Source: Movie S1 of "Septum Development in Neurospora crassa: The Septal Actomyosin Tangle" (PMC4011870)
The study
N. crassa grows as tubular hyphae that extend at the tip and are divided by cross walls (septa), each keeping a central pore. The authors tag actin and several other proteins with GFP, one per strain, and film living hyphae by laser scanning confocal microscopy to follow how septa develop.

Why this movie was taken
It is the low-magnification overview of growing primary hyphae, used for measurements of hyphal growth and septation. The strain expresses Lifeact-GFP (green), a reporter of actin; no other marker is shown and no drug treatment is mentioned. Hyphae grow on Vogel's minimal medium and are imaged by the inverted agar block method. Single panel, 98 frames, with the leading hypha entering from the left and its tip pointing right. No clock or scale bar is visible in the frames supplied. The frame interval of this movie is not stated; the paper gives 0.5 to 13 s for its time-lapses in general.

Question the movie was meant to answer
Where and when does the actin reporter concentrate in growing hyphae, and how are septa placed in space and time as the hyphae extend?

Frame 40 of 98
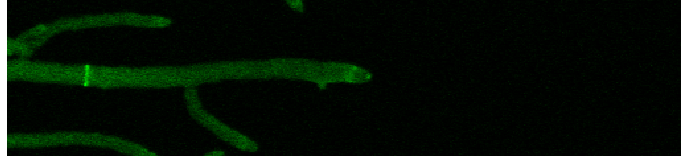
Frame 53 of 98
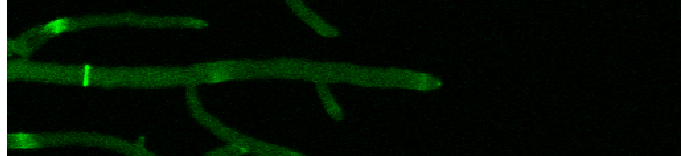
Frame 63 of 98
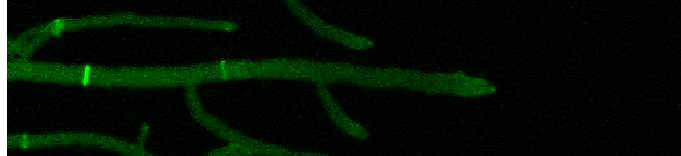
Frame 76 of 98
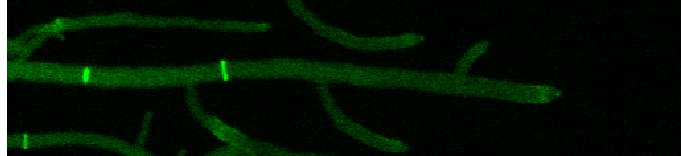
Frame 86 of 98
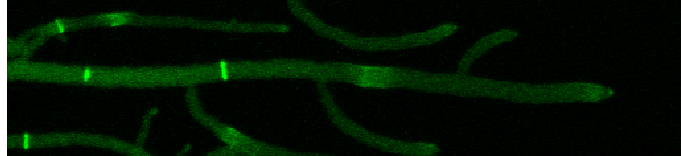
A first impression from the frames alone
Each septum is prefigured by a transient actin assembly 1-2 diameters long, which collapses to one thin line. Frames show a broad Lifeact zone at trunk site 1 (about 28-36), site 2 (50-60) and site 3 (78-88), then a thin full-width line within about 10 frames. The line starts much fainter than the zone (61-63, 92) and brightens only later. The background mentions only septa with a pore. Actomyosin coalescence into rings is established elsewhere. Inference: the zone is a precursor mesh that fixes the septal site before any ring exists, and much of its filament mass is lost rather than packed into the ring.

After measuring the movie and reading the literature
Actin tangle condenses into each septal ring
In growing Neurospora hyphae a broad actin tangle appears where a cross wall will form and usually condenses into a thin ring, as the source paper itself reports; part of the reporter signal leaves the site instead of staying in the ring.

Where a cross wall will form, a broad band of actin reporter lights up across the hypha and then narrows to a thin line. I counted eight bands in this field. Six became a line, including all three on the leading trunk; one had almost faded by the last frame and one was still a band. No ring appeared without a band before it. On the trunk the band peaks at frames 34, 58 and 84 and is a line by 38, 63 and 89-90. The upper hypha took about thirty frames.

Three claims need trimming. The decisive tests of filament loss, a 3D signal budget and photoconversion, cannot be run on this single-plane movie. The claim that the band fixes the septal site came out against: in Movie S6 a band coalesces, disperses, and another forms farther along. And the line is fainter than the band at 4 of 5 sites measured, not at trunk site 1.

What is seen is loss of reporter signal from the site. At 3 of 3 trunk sites the integrated excess falls 55-64%, or 71-78% after correcting for the flanking cytoplasm, with no saturated trunk pixels in the band phase. A remnant on the tip side dissolves outside the ring. Meanwhile cytoplasm tipward of the band dims to 0.73-0.85 of its local level in 6 of 6 flanks measured, below all 33 trunk null windows (0.888-1.171), and then recovers. Against this, the branch's base side did not dim (0.96), and the lower hypha read 0.83 during the first trunk event although no band of its own was in view, so that event is confounded. Sites 2 and 3 have mostly flat references (0.91-1.05). The null windows overlap and come from the trunk only.

I infer that part of the reporter returns to a mobile pool or moves tipward. Loss of probe binding, filament transport and depolymerisation are not separated, and the later brightening of rings is unexplained.

The source paper is about this very event. It names the septal actomyosin tangle, describes its condensation into a contractile ring, its asymmetry, abortion, and filaments left out that travel on (all nine figures). PMC3998894 describes the same transition in N. crassa, and PMC3281053 similar myosin strings in A. nidulans. Left as new are only the size of the signal loss and the dim cytoplasm, visible but unremarked in Fig. 1A. The latter may reflect a limiting probe. The finding as handed over is already reported.

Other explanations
1. Zone merely leaves focus, or lamp/display gain changes. Against: edges stay sharp; zone growth and flank dimming are reciprocal; at site 3 all three references are 0.99-1.02, and at site 2 they are 0.91-1.05. For: at site 1 the lower hypha read 0.83 and the rear trunk 0.86; single plane. About 7% as the main cause of the loss.
2. All mass enters the ring, which the optical section under-samples. For: the ring later brightens, net signal in the wide trunk window stays raised, no dip at site 1. Against: a tipward remnant dissolves outside the ring. About 15%.
3. Lifeact is displaced or redistributed while actin mass changes little (for example by competing binding proteins). Not excluded; about 15% as a major contributor.
4. Intact filaments travel to the next site (the paper's view). Described in the text and Figs 4A and 5; share unknown and unresolvable in S1.

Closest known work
Nearest, opened: PMC4011870 (source): same finding, same movie; left as new are only the signal budget and the dim cytosol.
PMC3998894 (opened, passages): N. crassa Lifeact-GFP; SAT >5 min before constriction, coalesces to CAR in 2-3 min; transition delayed 3-4-fold in an mst-1 mutant. No budget in passages read.
PMC3281053 (opened, passages): A. nidulans MyoB strings coalesce into rings, sometimes disperse and coalesce elsewhere, and leave as strings. Myosin II, not actin.
Not opened, abstract openings only: PMC5077295 (actin bundles expelled during ring contraction, a later stage), PMC5614989 (search-capture-pull-release), PMC7148320 (in vitro growth-depletion feedback).

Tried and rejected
Speed of the dark trough: minima gave roughly 12-15 px/frame at sites 1-2, centroids 23-35, tip 5.4; the methods disagree, so no speed is claimed. Conservation of total trunk signal: net drifts up by 25-30k, so not claimed. My earlier remark that the upper hypha also fell at site 1 did not survive trend correction (1.03); the lower hypha's fall did (0.83). Null windows overlap and come from the trunk only, so they are a weak calibration for the thinner hyphae. Budget in S2, S4, S6 blocked (19 near-duplicate frames in S2). Frame interval and scale are not stated for S1, so frames and pixels are used. Searches for a cytosolic drawdown in septation found none.

